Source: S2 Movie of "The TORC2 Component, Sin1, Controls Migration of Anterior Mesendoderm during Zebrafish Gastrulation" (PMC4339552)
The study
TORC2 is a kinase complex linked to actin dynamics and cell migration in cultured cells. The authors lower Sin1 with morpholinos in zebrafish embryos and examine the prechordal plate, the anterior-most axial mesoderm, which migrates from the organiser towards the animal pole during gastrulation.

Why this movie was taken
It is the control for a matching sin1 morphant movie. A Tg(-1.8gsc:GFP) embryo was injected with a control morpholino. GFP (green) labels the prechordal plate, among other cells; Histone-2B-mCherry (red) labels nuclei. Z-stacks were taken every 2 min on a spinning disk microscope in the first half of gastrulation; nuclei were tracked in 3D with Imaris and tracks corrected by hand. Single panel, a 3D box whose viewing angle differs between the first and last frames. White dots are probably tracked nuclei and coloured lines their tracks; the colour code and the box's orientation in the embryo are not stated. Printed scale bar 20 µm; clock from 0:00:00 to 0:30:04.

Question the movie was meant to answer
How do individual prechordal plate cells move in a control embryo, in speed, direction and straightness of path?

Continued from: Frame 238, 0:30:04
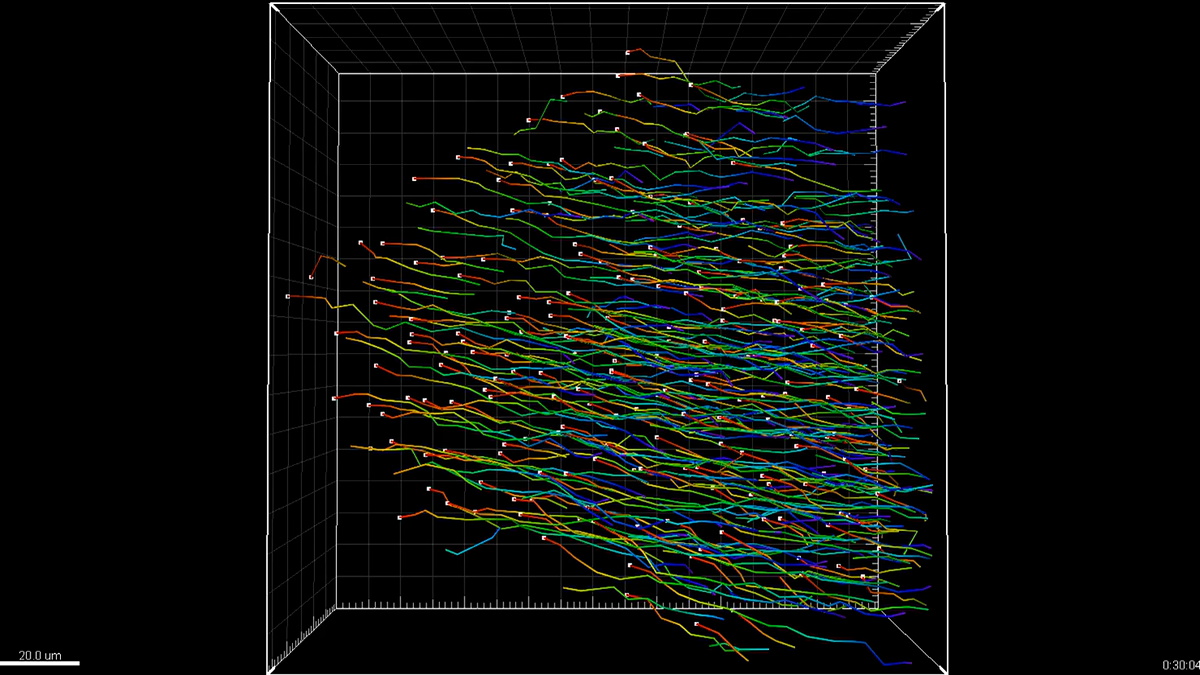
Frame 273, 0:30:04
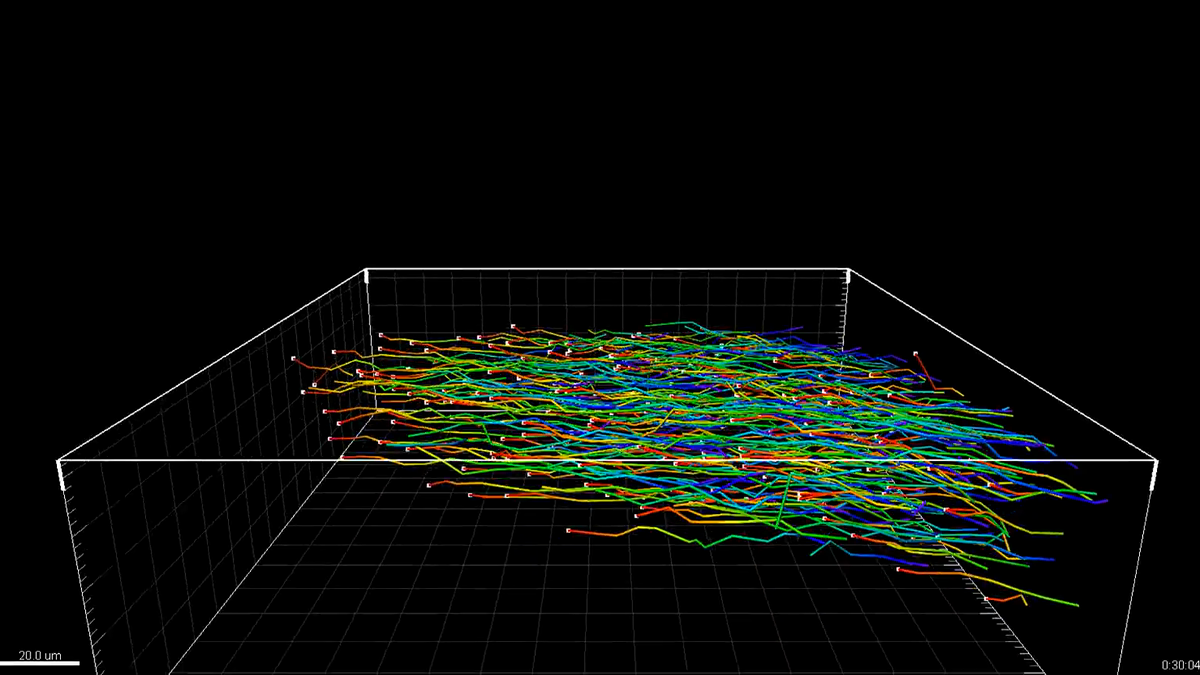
The prechordal plate cells make no new movement, as the clock stays at 0:30:04, but this flatter view shows that they migrated mainly within the plane of the tissue. Paths that looked gently zigzagging face-on remain shallow, nearly parallel lines across a thick band. Cells at different depths thus shared a heading, with no obvious layer flowing another way, consistent with mechanical coupling through the stack and confinement between ectoderm and yolk. Depth movement is therefore a weaker general explanation for the earlier slowing, although I cannot pick out those particular cells.

A few cells do change depth. One at the trailing edge, tracked only late, ends with a steep step of very roughly 8-10 µm that looked short face-on; it may be changing layers, or the step may be a linking error. The slight overall slope could reflect embryo curvature, sideways movement or perspective. Control migration stays persistent and collective in 3D.

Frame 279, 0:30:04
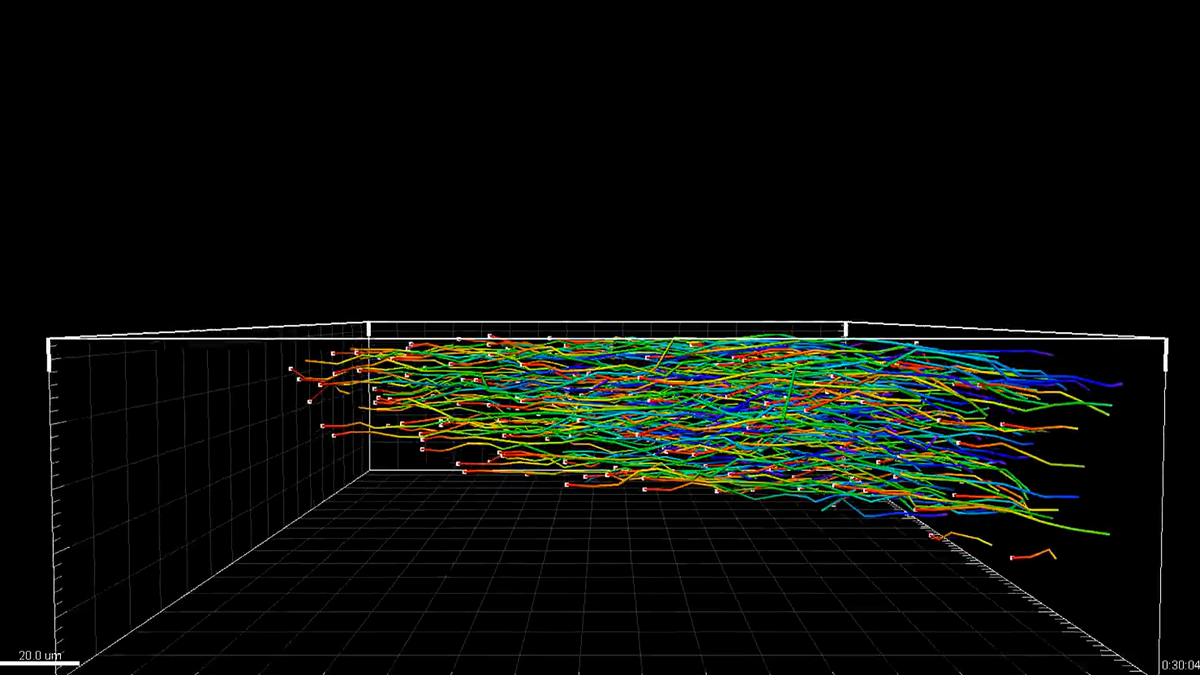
The prechordal plate cells make no further movement, as the clock stays at 0:30:04, but the almost edge-on view confirms that they advanced as a stack of cells sharing one heading. Completed paths fill a band probably a few tens of micrometres thick, with upper, middle and deep cells running nearly parallel and no layer reversing or shearing past another. Adhesion through the stack, plus confinement between ectoderm and yolk, could account for this.

Many deep paths near the trailing edge still slope towards the bright-nuclei face as they run forward, so real outward movement along the curved embryo becomes more likely, although perspective can mimic it.

Exceptions are rare. Two steep steps of about 9 and 13 µm persist within the stream, each with some 7-8 µm in depth and roughly two to three times the typical 2-min displacement, so a linking error is at least as plausible as a cell changing layers. The trailing-edge step noted earlier is now largely hidden by other tracks and remains unresolved.

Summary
Prechordal plate cells migrate as a stack several cells deep, about 30 µm thick here. In other zebrafish work, each cell crawls using actin-rich protrusions while E-cadherin contacts hold it to its neighbours; neither is labelled here. The 0:00:00 views show only layering: most marked cells lie beneath the brightest, probably ectodermal, nuclei.

By 0:06:07 the gsc:GFP-positive plate was advancing, presumably animalward, and it kept going to 0:30:04 with new cells entering the imaged volume from behind. Bright nuclei over the plate mostly moved much less and those ahead barely advanced, so whole-embryo drift cannot explain the advance. A few cells strayed; one turned sideways by 0:12:05, then caught up by 0:20:02. Individual leaders paused briefly at different times, one at 24-26 min and another at 26-28 min. From about 22 min the paths tilted slightly to one side, as did bright nuclei over and ahead of the plate, which suggests tissue drift. A nucleus ahead of the plate reached anaphase by 20 min, and one daughter nucleus re-formed by 26-28 min. Cells at all depths moved nearly parallel and at similar speed, probably because contacts couple them within a confined space.

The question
Control cells move steadily, in a shared direction, along nearly straight paths. The median speed in projection was about 2.1-2.7 µm/min in every 2-min interval, matching the 2-3 µm/min reported for wild-type prechordal plate (PMC6365057), with brief individual pauses but no sustained slowdown. Most headings lie within about 20° of each other, one flank being more oblique (up to about 30°). For tracks followed for at least 14 min, end-to-end distance was typically about 97% of path length, probably an overestimate because smooth tracks are easiest to follow; clear hooks are rare.

The movie answers direction and straightness clearly, and speed well in projection. True speeds need the 3D coordinates and drift correction, and the embryo's axis is not marked. Whether this behaviour requires Sin1 cannot be judged without the morphant.

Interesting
1. The large pale nuclei move nearly with the plate (about 10-15 µm from 6 to 12 min). If yolk syncytial, they may be mechanically coupled to it. The movement is fairly certain, their identity is not: they lie level with the upper marked cells, not beneath them. Test with a yolk-syncytial-layer-specific nuclear label, then track these nuclei after ablating the plate.

2. Hooked paths cluster at the front and margins, and the cell beside the large bright nucleus rejoined the stream. Contact with neighbours may orient and correct cells. Confidence is moderate, as hooks are few and linking errors possible. Test by imaging membranes and actin in mosaic embryos, measuring turning against contact number, and transplanting single cells ahead of the plate.

3. In the first 12 min, bright nuclei over the plate advanced about 4 µm per 6 min, those ahead only about 1 µm. The plate may drag overlying ectoderm by friction, as reported elsewhere (PMC6365057). Confidence is low to moderate, as few nuclei were followed and the difference was gone by the last 10 min. Test by tracking ectoderm above, beside and ahead of the plate in 3D, before and after ablating the plate or reducing E-cadherin.

